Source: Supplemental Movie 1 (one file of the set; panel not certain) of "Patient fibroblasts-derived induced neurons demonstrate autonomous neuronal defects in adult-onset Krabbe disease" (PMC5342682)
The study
The authors convert skin fibroblasts from healthy controls and two adult-onset Krabbe disease patients (KD1, KD2; compound heterozygous GALC mutations) directly into induced neurons (iNeurons) by lentiviral PTBP1 knockdown, and compare their neurites, lysosomes and mitochondria.

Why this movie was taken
Live iNeurons were transfected with Mito-GFP (mitochondria, green) and incubated with Lysotracker-Red (lysosomes, red) to watch both organelles. This file shows a single red channel (label W=594), most likely Lysotracker-Red; no green signal is visible in the frames supplied, and cell outlines are not marked. The file has no caption of its own, so whether the cell is control, KD1 or KD2 is unsure. Single panel, DeltaVision fluorescence microscope, one frame about every 3 s for 3 min (61 frames; printed clock 0.298 s to 3 min 0.136 s). Scale bar 15 µm.

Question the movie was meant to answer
What are the shape, distribution and movement of the labelled organelles in a live iNeuron over three minutes?

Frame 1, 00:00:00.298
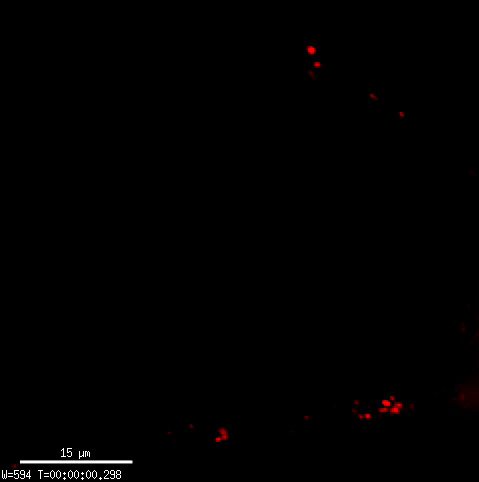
The acidic organelles of a human neuron, made directly from a skin fibroblast by PTBP1 knockdown, are on view, most likely lysosomes and late endosomes. Their V-ATPase pumps protons inward, and Lysotracker, a weak base, becomes trapped there, so each spot reports an acidic lumen rather than lysosomal protein or enzyme activity. In cells generally, kinesins carry these organelles outward along microtubules and dynein carries them back (PMC9452499), with many pausing in between. GALC works inside them, degrading galactosylceramide and psychosine (PMC9255775); in Krabbe disease, impaired GALC could alter lysosome shape, clustering or transport. The movie tests those features, though this cell's genotype is not stated.

At the start, the lysosomes are discrete, mostly round and roughly 0.5–1 µm across, and unevenly distributed. One row runs about 30 µm, with a tight group of bright organelles, a smaller group farther along and single faint ones between. The Mito-GFP recording of the same field shows that this row follows a mitochondria-filled process 2–3 µm wide, which broadens and leaves focus as it enters the diffuse signal at the field's edge, probably a soma or thick process base. The second, sparser row lies in another such process, its brightest members at an expansion about 5 µm across. The clusters could be docked lysosomes or simply a momentary crowd; only later frames can show which organelles move.

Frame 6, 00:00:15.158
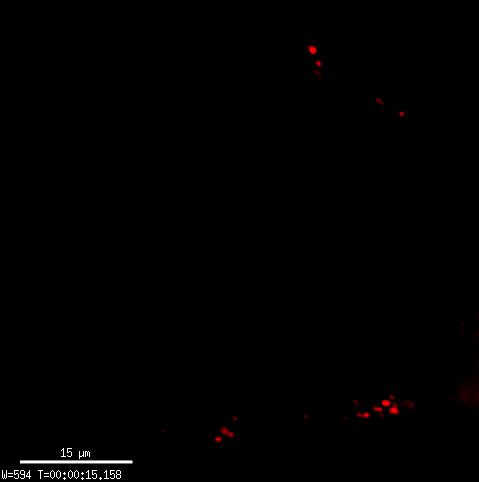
The neuron is running short-range lysosome traffic past a mostly parked population. One faint acidic organelle travels about 6 µm along the neurite in 15 s, passing the small group toward the large cluster. It creeps at first, accelerates to roughly 0.7 µm/s, then nearly stops just beyond the group. That directed, uneven run fits motor transport on microtubules better than diffusion. If the diffuse edge signal is a soma, the run is retrograde and probably dynein-driven, but neither polarity nor motor is shown.

The small group proves to be separate organelles: one stays put while its neighbours shift by up to about 1 µm, consistent with tethering or brief motor tugs. The large cluster keeps its brightest members while others rearrange, so it is more than a momentary crowd. In the other process, an elongated organelle hardly moves, then jumps about 0.8 µm away from the row's brightest group in the last 3 s, so pausing does not mean permanent anchoring.

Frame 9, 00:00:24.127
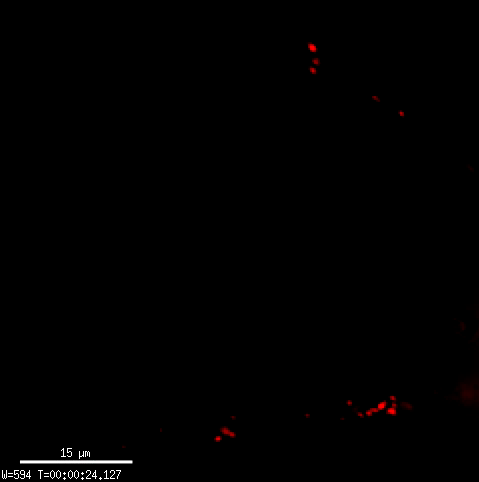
The neuron's lysosomes are mostly paused here, with short steps in place of long runs near the clusters. The organelle that ran past the small group has stalled just beyond it, drifting back only slightly, and the group itself barely shifts, so the earlier run ended in a real pause. Well beyond the group, a faint organelle probably moves about 2.7 µm toward it in 3 s, then holds.

At the large cluster's edge, one organelle jumps about 1 µm away from the cluster within 3 s, then holds; its later brightening probably reflects focus rather than acidification. In the last 3 s, three inner organelles shift about 0.5 µm and line up in a slanted chain while a bright neighbour hardly moves. Different timing and directions suggest each organelle is separately tugged by motors or held by tethers. The chain may be simple crowding, as contact or fusion is not resolved.

In the other process, the elongated organelle gives back most of its jump, retreating about 0.5 µm in the first 3 s and then nearly holding. The neighbour on its other side stays still, so this recoil is its own, as expected if opposing motors or an elastic tether pull on it.

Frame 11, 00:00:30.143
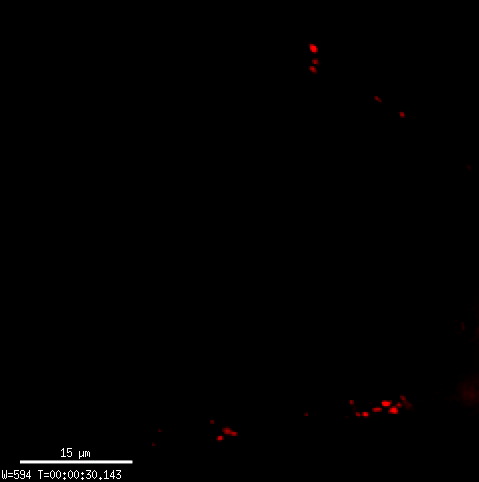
The neurite now carries lysosomes in both directions at once. The organelle that ran past the small group and stalled reverses, covering about 2.8 µm back past that group in 6 s and slowing in the second half. Over the same 6 s, a faint organelle farther out travels about 4 µm the opposite way, toward the group, at roughly 0.9 then 0.5 µm/s. The group itself shifts only about 0.3 µm, so neurite drift cannot explain either run. The reversal probably reflects dynein and kinesin sharing one cargo, although mixed-polarity microtubules could also allow it.

In the large cluster, the slanted chain opens: two members back away about 0.4 µm while the third ends up closer to the bright organelles. That favours temporary crowding over fusion. An upper organelle moves about 1.2 µm toward the diffuse edge signal in the last 3 s.

In the other process, the elongated organelle steps forward about 0.7 µm, then partly back, beside a nearly still trio, so this movement is mostly its own.

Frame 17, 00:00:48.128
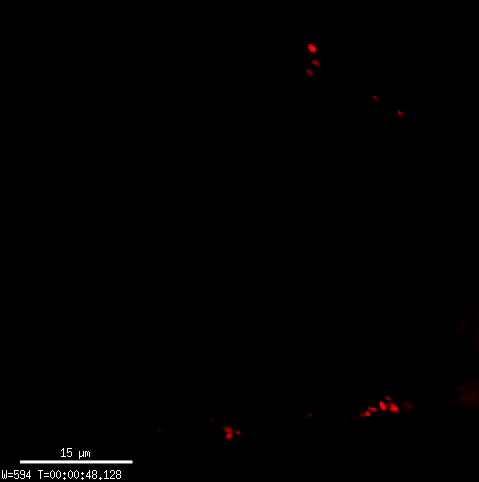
The neurite now shows its longest lysosome run so far. Most likely, the faint organelle already heading in from farther out passes the small group and continues toward the large cluster. It covers roughly 14 µm in 15 s, slowing to about 0.5 µm/s beside the group and then running at 1.2–1.3 µm/s, which fits processive microtubule-motor transport. It is no longer distinct in the last frame, so it may have reached the single organelle ahead or left focus. A parked neighbour stays behind.

In the small group, one organelle jumps about 1.5 µm in the last 3 s and ends up against its nearly still neighbour. At the large cluster, the upper organelle pauses, then reverses about 2.5 µm away from the edge signal, accelerating over 9 s. The brightest two hold their places, again suggesting individually driven or tethered cargoes. The cluster's outlying upper organelle disappears in the last 3 s, by movement or focus.

In the other process, one trio member separates slightly; the elongated organelle mostly shares a small drift with its neighbour.

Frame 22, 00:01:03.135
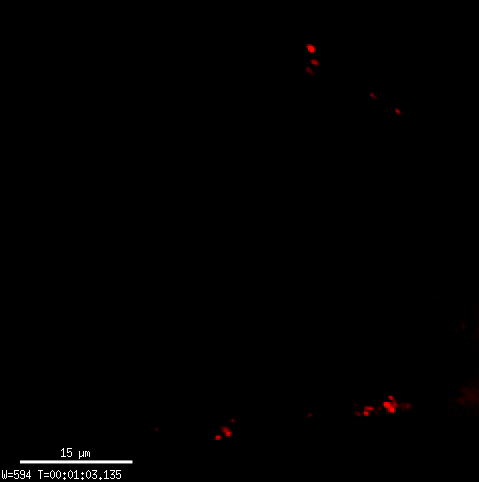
The neurite returns to short, slow lysosome steps, again in opposite directions. A faint acidic organelle parked beside the small group pauses for about 6 s, then moves about 2.5 µm toward the large cluster over the next 9 s, at about 0.3 µm/s. Two group members go the other way: one closes on its neighbour by at least 1 µm, and another moves out by 1.5 µm in two steps, mostly in the first and last 3 s, separating from its partners. Their opposite paths rule out simple neurite drift and suggest individually driven cargoes, with the slow pace probably reflecting motor competition or tethering.

In the large cluster, the two brightest organelles, previously holding their places, now converge from about 1.7 to 1.1 µm and overlap optically. This could be crowding, contact or the start of fusion. The trailing members still rearrange.

The lone organelle between the groups stays still and no runner clearly leaves it, so the long run's end remains unresolved. In the other process, small shared shifts fit neurite drift.

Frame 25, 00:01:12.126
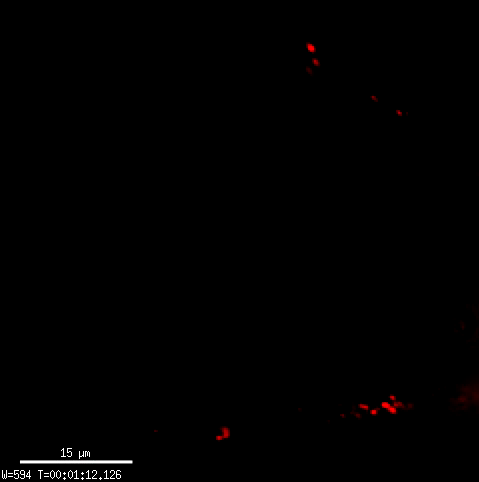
The neurite has switched from slow steps to a one-way surge, with two faint acidic organelles apparently running toward the large cluster. The one creeping away from the small group accelerates to about 1 and then 1.4 µm/s before slowing, covering roughly 9 µm in 9 s. The lone organelle ahead waits about 3 s, then travels about 4.4 µm. This is the simplest pairing at 3 s sampling, since swapped identities would need an implausibly fast jump. The earlier slow pace and stop were therefore temporary, probably a release from tethering or motor competition. If the edge signal is a soma, both runs are retrograde and probably dynein-driven.

Behind the cluster's bright pair, a round organelle steps about 1.2 µm toward the pair while an elongated neighbour shifts about 0.8 µm away. The pair still shows two lobes, so fusion gains no support. The small group tightens into an overlapping hook, probably crowding. In the other process, two outlying organelles share a slight drift.

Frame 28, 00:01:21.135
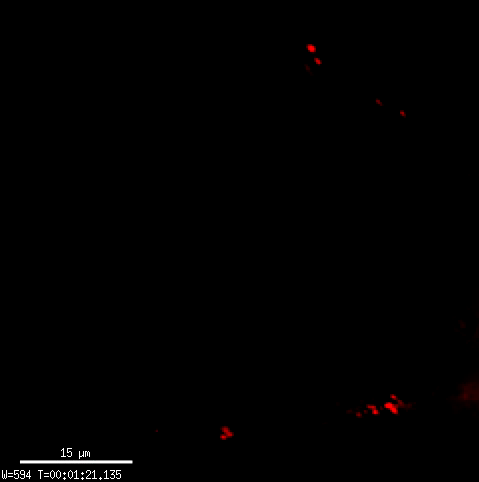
The neurite now delivers both inbound acidic organelles to the back of the large cluster. The follower runs another 5 µm in 6 s, speeding up from about 0.7 to 1.1 µm/s, and reaches a faint organelle parked at the cluster's tail. In the last 3 s only a dim spot remains there, so it may have stopped and left focus or moved in among the others. The leader probably covers about 1.6 µm in the first 3 s to join the trailing members, which stay separable. Such arrivals suggest the cluster gathers moving cargo, though capture is not proven.

Inside the cluster, the elongated organelle reverses and closes on its round neighbour, from about 1.5 to 0.9 µm, mostly in the first 3 s. The bright pair keeps two lobes. The small group's hook opens into three lobes in the last 3 s, supporting crowding over fusion. Shifts of up to about 0.5 µm shared across both processes are probably drift.

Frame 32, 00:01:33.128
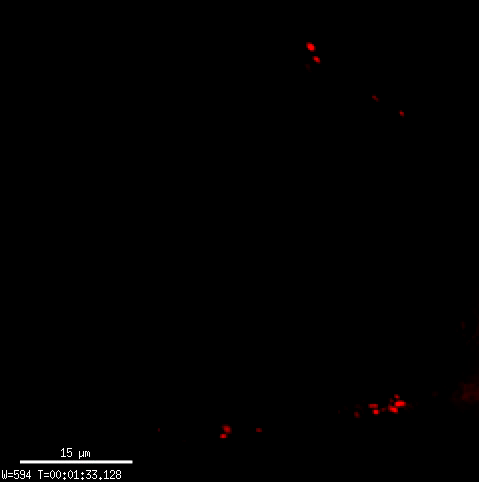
The small group releases one of its lysosomes, showing that membership there is temporary. One member separates from its two partners by about 0.7 µm in the first 3 s and almost pauses. It then moves off toward the large cluster at about 0.35 and finally 0.6 µm/s, covering nearly 4 µm in 12 s. Its partners barely shift, so neurite drift cannot explain this. The slow, then faster start resembles the previous departure and probably reflects motors overcoming tethering or an opposing motor.

Within the large cluster, one of the bright pair appears to slide past the other toward the diffuse edge signal, about 1.5 µm, mostly in the last 6 s, and now overlaps a fainter neighbour. The partner stays behind, favouring temporary contact over completed fusion. The trailing members largely hold; dim signals there are too weak to show where the follower went.

In the other process, an outlying organelle steps about 0.7 µm toward the trio, mostly in the first 3 s, while its neighbour stays still, so this is its own movement.

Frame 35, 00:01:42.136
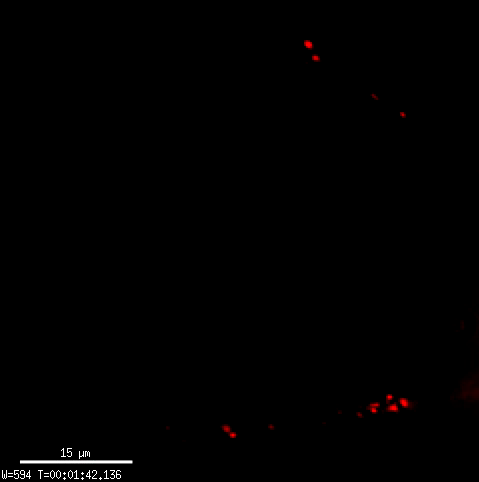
The neuron's slow outbound-from-the-group lysosome stalls while others make brief, separate steps. The organelle that left the small group covers about 1 µm in 3 s, then 0.4 µm, then almost nothing, so its release leads to another pause rather than the fast run seen in the previous departure. One of its former partners waits about 6 s, then jumps about 1.2 µm toward the large cluster, slipping past a motionless neighbour. A faint, more distant organelle holds for 3 s, then creeps about 1.2 µm toward the group. This start-stop pattern fits intermittent motor engagement or release from tethers.

In the large cluster, the bright pair separates to about 1.6 µm, strengthening the case for temporary contact over completed fusion. The upper organelle moves about 0.9 µm away from the edge signal, mostly in the last 3 s, while the pair's trailing member stays put, so these moves are individual. The trailing members mostly hold. A very dim spot appears behind them at the end, but its source is unclear.

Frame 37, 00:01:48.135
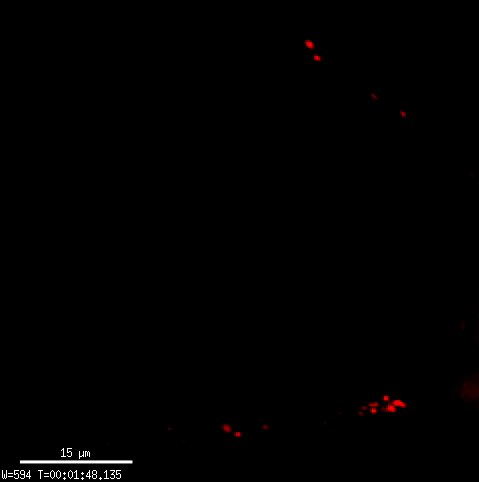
The neuron's traffic stays in local, back-and-forth mode, with no long runs. The lysosome that left the small group and stalled now reverses, moving about 0.6 µm back toward it in 3 s and then only 0.2 µm. Its former partner comes the other way by about 0.5 and then 0.2 µm, while the third member stays still, so neurite drift cannot explain either step. Release from the group therefore does not commit an organelle to inward travel; opposing motors probably still share the cargo. The distant organelle steps forward and mostly back again.

At the front of the large cluster, the bright organelle that slid ahead now resolves into two touching lobes, one about 0.9 µm nearer its old partner. The second is probably the overlapping neighbour seen earlier, though fission cannot be excluded. At the tail, a faint organelle draws away by about 0.6 µm, mostly in the last 3 s, beside motionless members, so it moves independently. The other process shows only slight shifts.

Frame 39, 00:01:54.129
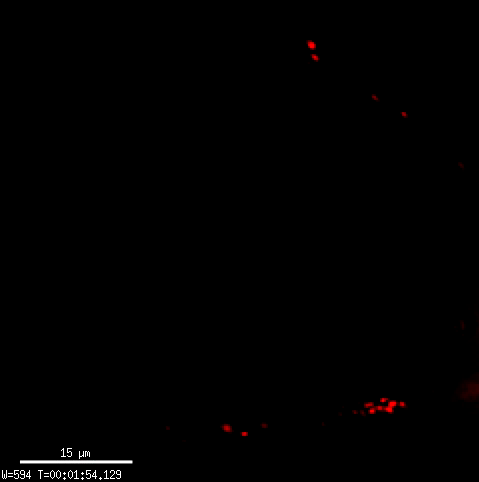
The neuron's lysosomes keep exchanging neighbours. In the small group, the member already heading for the large cluster advances about 0.6 and then 0.3 µm while its old partner stays still. It therefore continues separating but slows, probably through tethering or motor competition.

At the front of the large cluster, the two touching lobes part to about 1.3 µm. The inner one backs toward its old partner and overlaps it again, while the outer stays put, so the lobes behave as separate organelles. Repeated contact and release favours crowding over fusion. A faint spot emerges beside that partner. Two tail organelles overlap, then separate as one lies about 1 µm farther from the cluster, but their identities may have swapped.

In line with the other process, a faint organelle near the field's edge runs about 1.9 µm toward the row in 3 s, then stops, suggesting a brief motor-driven step. At the row's far end, two organelles close by about 0.4 µm, moving oppositely in the last 3 s, so drift alone cannot explain it.

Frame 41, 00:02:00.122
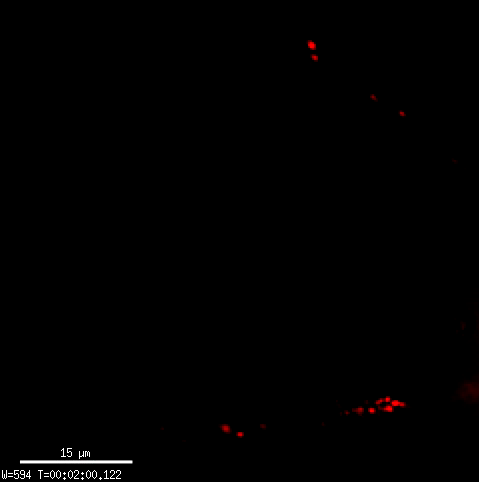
The neuron's lysosomes go on making short, reversible steps, and the large cluster is reshuffled again. In the small group, the member that had been heading for the cluster only drifts about 0.2 µm with its neighbours, then backs about 0.5 µm toward its still partner in the last 3 s. Meanwhile the distant organelle steps about 0.7 µm outward. Slow starts followed by retreat probably reflect competing motors or elastic tethers.

In the cluster, the two front lobes overlap again as the inner one closes by about 0.3 µm, another reversible contact. Behind them, signal from the elongated organelle's place shifts about 1 µm forward to lie beside the upper organelle. A dimmer part trails, then is lost as a tail spot brightens, so splitting cannot be told from neighbours swapping places. One tail organelle retreats about 1 µm, mostly in the first 3 s.

Near the other process, the edge organelle resumes at about 0.2 µm/s toward the row, so its earlier stop was a pause.

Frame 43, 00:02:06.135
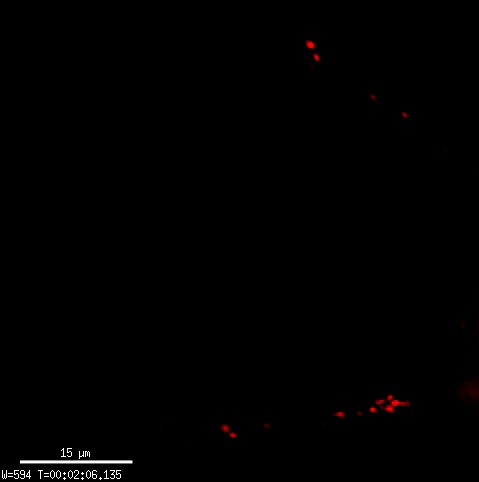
The neuron now sends a lysosome away from the large cluster, so traffic at the tail is not only inward. The brighter tail organelle appears to move about 1.8 µm outward in the first 3 s, then 0.8 µm more slowly, leaving a dim neighbour in place while the rest of the cluster holds. This fits motor-driven exit, kinesin-powered if the edge signal is a soma. Because it passes a dim tail organelle, swapped identities or a brightness change cannot be excluded.

In the small group, the separated member returns steadily, about 1 µm in 6 s, beside its still partner, so its departure was reversible. The more distant single organelle beyond it creeps the opposite way, about 0.5 µm in the last 3 s. At the cluster's front, the two lobes stretch apart slightly, again favouring contact over fusion.

Near the other process, the edge organelle advances about 1.8 µm toward the row, apparently mostly in the first 3 s, while the nearest row member steps about 0.4 µm to meet it, so neurite drift alone does not explain both.

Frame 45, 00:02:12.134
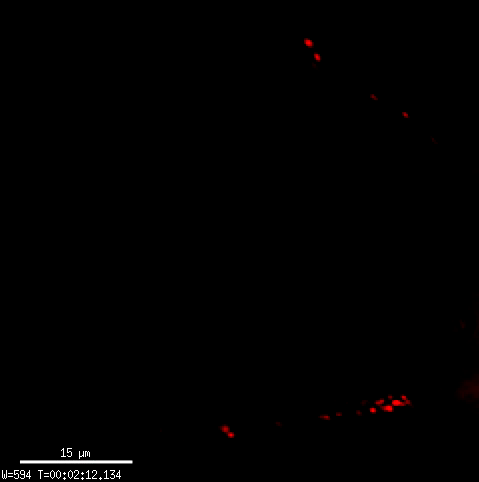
The neuron's lysosomes keep moving both ways along the neurite, still in short runs. The single organelle between the groups, which earlier left the small group and stalled, runs about 2.5 µm toward the large cluster in 3 s, then backs about 1 µm in the next 3 s. The small group merely tightens slightly, so the reversal probably reflects competing motors or tether recoil.

The organelle that left the cluster's tail stretches along the neurite and then moves on outward, about 1.7 µm clear of a fainter one left behind. This looks like passing rather than fission: the signal left behind matches, in place and within about 10% in brightness, the organelles already parked there before the bright one arrived. The outward run therefore continues, probably motor-driven, with the traveller having only overlapped parked cargo.

At the cluster's front, a bright spot appears about 1.4 µm nearer the edge signal as the upper organelle dims, probably its forward jump. Near the other process, the edge organelle advances steadily at about 0.35 µm/s toward unmoving row members, fitting continued transport rather than neurite drift.

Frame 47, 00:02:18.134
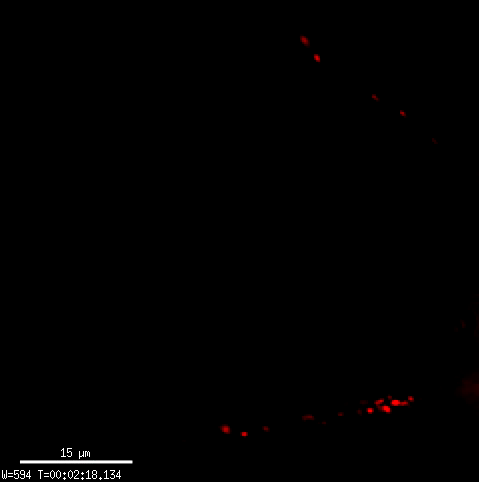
The neuron now runs opposing lysosome traffic in the neurite between its two groups. One small-group member leaves its parked partner and steps about 1.5 µm toward the large cluster in 3 s, then nearly stops. The single organelle ahead continues its reversal, creeping about 0.4 µm toward the small group and then speeding up to cover about 1.4 µm. The organelle travelling out from the cluster's tail does the same, about 0.6 and then 1.5 µm. With the parked partner unmoved, these opposite runs fit separately engaged motors rather than neurite drift.

The organelle left behind hardly moves as the gap grows from about 1.7 to 4 µm, as expected if it was parked there all along. A dim organelle off their line shows again and looks brighter once the traveller has passed; it has held this place since about 1:42, so it is parked cargo, not a new fragment.

The large cluster mostly holds, apart from its front organelle advancing about 0.9 µm toward the edge signal. In the other process, the edge organelle stalls, while one of the far-end pair moves about 0.6 µm from its still partner and dims to about half, probably leaving the focal plane, as the mitochondria around it stay in place.

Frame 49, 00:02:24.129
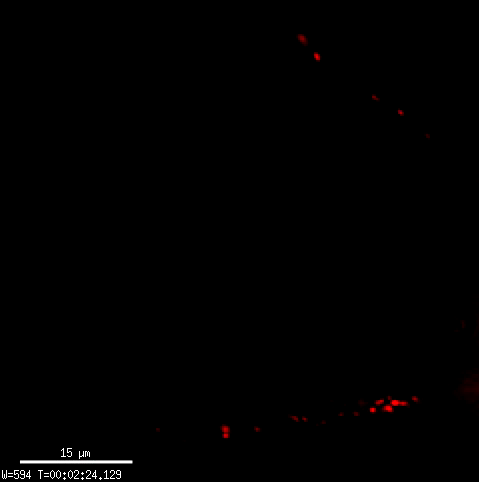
The small group recaptures a lysosome that had just left it, so its departure was another reversible excursion. The bright member pauses for about 3 s, then jumps back roughly 2.7 µm (about 0.9 µm/s) to sit against its unmoved partner. The single organelle ahead also moves toward the group, about 1.1 µm in the first 3 s, then stops. Different timing beside a fixed neighbour fits separate motor engagements rather than neurite drift.

The organelle travelling out from the tail advances about 1 µm while stretched, then resolves into two spots roughly 1.2 µm apart. Nothing was parked at this place a few seconds earlier, and their combined brightness equals that of the stretched organelle. Fission is thus possible, but so are two cargoes that had travelled overlapped. Beyond the small group, about 9 µm out, a faint organelle returns in the last 3 s close to where the distant organelle faded about 12 s earlier, so it is probably the same one back in focus.

In the large cluster, one tail organelle edges about 0.5 µm outward while its bright neighbour shifts slightly inward; the rest hold. Near the other process, the edge organelle stays stalled for 3 s, then resumes with about 1 µm toward the row, so that stop too was a pause.

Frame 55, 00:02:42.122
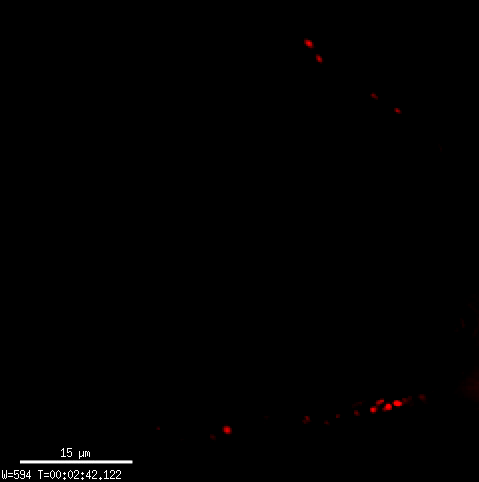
The neurite carries two lysosomes in opposite directions, apparently past each other. The single organelle beside the small group reverses again and moves about 6.5 µm toward the large cluster, starting slowly, peaking near 0.7 µm/s and then holding about 0.3–0.4 µm/s until it overlaps a parked organelle. The outer of the two spots from the tail travels about 3–4 µm outward, mostly in the first 9 s, then nearly stalls. Swapped identities are possible where they cross, as both dim there, but separate motor engagement, perhaps on different microtubules, is the simplest reading.

The small group loses its tight contact: one member probably jumps about 2 µm outward in 3 s, dims and parks, so recapture was brief. Its partner gains only about a tenth in brightness, far less than the lost member carried, so fusion is an unlikely explanation; most of the lost signal probably left focus.

In the cluster, the bright pair touches and then parts, again without completed fusion; the front organelle advances about 1 µm, mostly late. At the other process's far end, the organelle that had moved off and dimmed returns about 1.4 µm and brightens beside a nearly still partner, a reversible excursion partly out of focus. The edge organelle steps inward, pauses about 9 s, then reverses roughly 3.3 µm in 6 s, so its approach was not committed.

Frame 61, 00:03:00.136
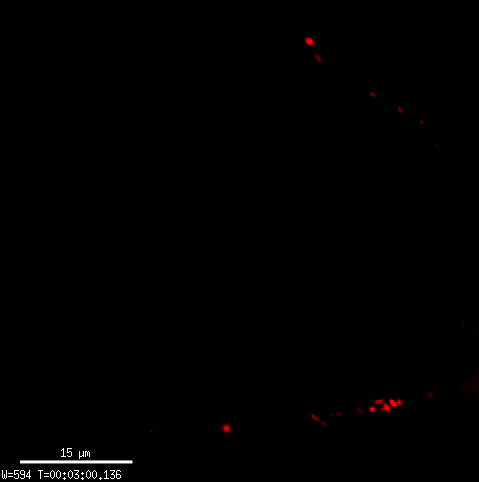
The neuron ends the recording in the same mode, with mostly parked lysosomes and brief motion in both directions. Between the groups, an overlapped pair separates within about 6 s: one member steps roughly 1.5 µm toward the large cluster, while an organelle ahead backs up about 0.7 µm to meet it. They finish as a slanted chain, resembling earlier temporary crowding. A very faint organelle probably runs past them at about 0.8–1.2 µm/s, suggesting parked cargo does not block the neurite. The small group's bright member stays put, while its dim neighbour brightens and then disappears after 9 s; the bright member gains nothing, so the neighbour probably left focus rather than merged.

At the large cluster's front, a dim organelle draws back about 1.3 µm against a bright one, still resolved as separate lobes; the leading organelle creeps about 1 µm toward the edge signal.

Near the other process, the edge organelle stays parked where its reversal ended. A second faint organelle comes into view ahead of it, on a line about 0.8 µm to the side, advances about 1.8 µm toward the row and slows, so lysosomes there probably use more than one microtubule path. Without a stated cell identity or a matched control, none of this can be attributed to GALC loss.

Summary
A fibroblast-derived human neuron holds most of its acidic organelles, probably lysosomes and late endosomes, parked in groups along processes 2–3 µm wide, while a few move between them. Lysotracker reports acidic lumens. In cells generally, kinesin and dynein drive such traffic along microtubules (PMC9452499), and the uneven, directed runs here fit that, although neither motor was labelled.

From 0:00 to 0:30, one organelle ran inward past the small group, paused and reversed. Between 0:30 and 0:45 a faint one covered roughly 14 µm, reaching about 1.3 µm/s. At 1:03–1:21 two organelles ran toward the large cluster, and both probably reached its tail. Short, reversible steps dominated from 1:24 to 2:00. From 2:00 to 2:42 organelles apparently left the cluster's tail while others moved toward it. By 3:00 the small group, three organelles at the start, showed one bright member, through departure or defocus. The large cluster persisted despite rearrangement, and one organelle lay ahead of it, nearer the diffuse signal, where the process broadens into a probable soma or thick base.

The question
The movie answers it partly. The acidic organelles are mostly round, roughly 0.5–1 µm across, with a few elongated, and they sit unevenly: one large cluster, one small group and scattered singles, plus a sparser second row (0:00, 1:42, 3:00). Most pause or step by under 2 µm; a few run for several micrometres in either direction (0:30–0:45, 1:03–1:21, 2:24–2:42). Mitochondria are absent from this file, but the Mito-GFP recording of the same field shows both rows in mitochondria-filled processes: mostly strands, with a lasting patch of rounded, swollen mitochondria between the two lysosome groups. Faint, crossing organelles make some tracks uncertain at 3 s sampling. Microtubule polarity and genotype are not given; the order of the files hints at a patient cell, which is unconfirmed, so no effect of Krabbe disease can be judged.

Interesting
1. The large cluster keeps its place while its members rearrange and probably exchange with traffic. It could be a local docking site or branch point; the mitochondria show no bulge there, which weakens, without excluding, a swelling. Persistence is well supported; exchange is moderately so. Mark membrane and microtubules, photoactivate individual lysosomes, and depolymerise microtubules.

2. Organelles often reverse, and two departures from the small group began slowly before speeding up (0:48–1:12, 1:21–1:33). Competing motors or release from tethers could explain this; in a purified system, dynein and a kinesin on one vesicle are enough for runs, pauses and reversals (PMC10662051). Reversals are fairly certain, though some identities are not; the mechanism is a guess. Track at 5–10 frames per second with polarity markers, inhibiting dynein or depleting kinesin-1 or BORC, which acts with ARL8 to recruit kinesins; ARL8 can also recruit dynein (PMC9452499).

3. Organelles repeatedly touch and separate without proven fusion (bright pair, 1:03–1:42). A tail organelle stretched and left a fainter one behind (2:06–2:12), but that one was already parked there, so it was probably only passed. The traveller itself then resolved into two with unchanged total brightness (2:21–2:24), which could be fission or overlapping cargoes parting. Confidence in fission is low. Image LAMP1 with a luminal dextran at super-resolution, comparing control and patient cells with and without restored GALC.

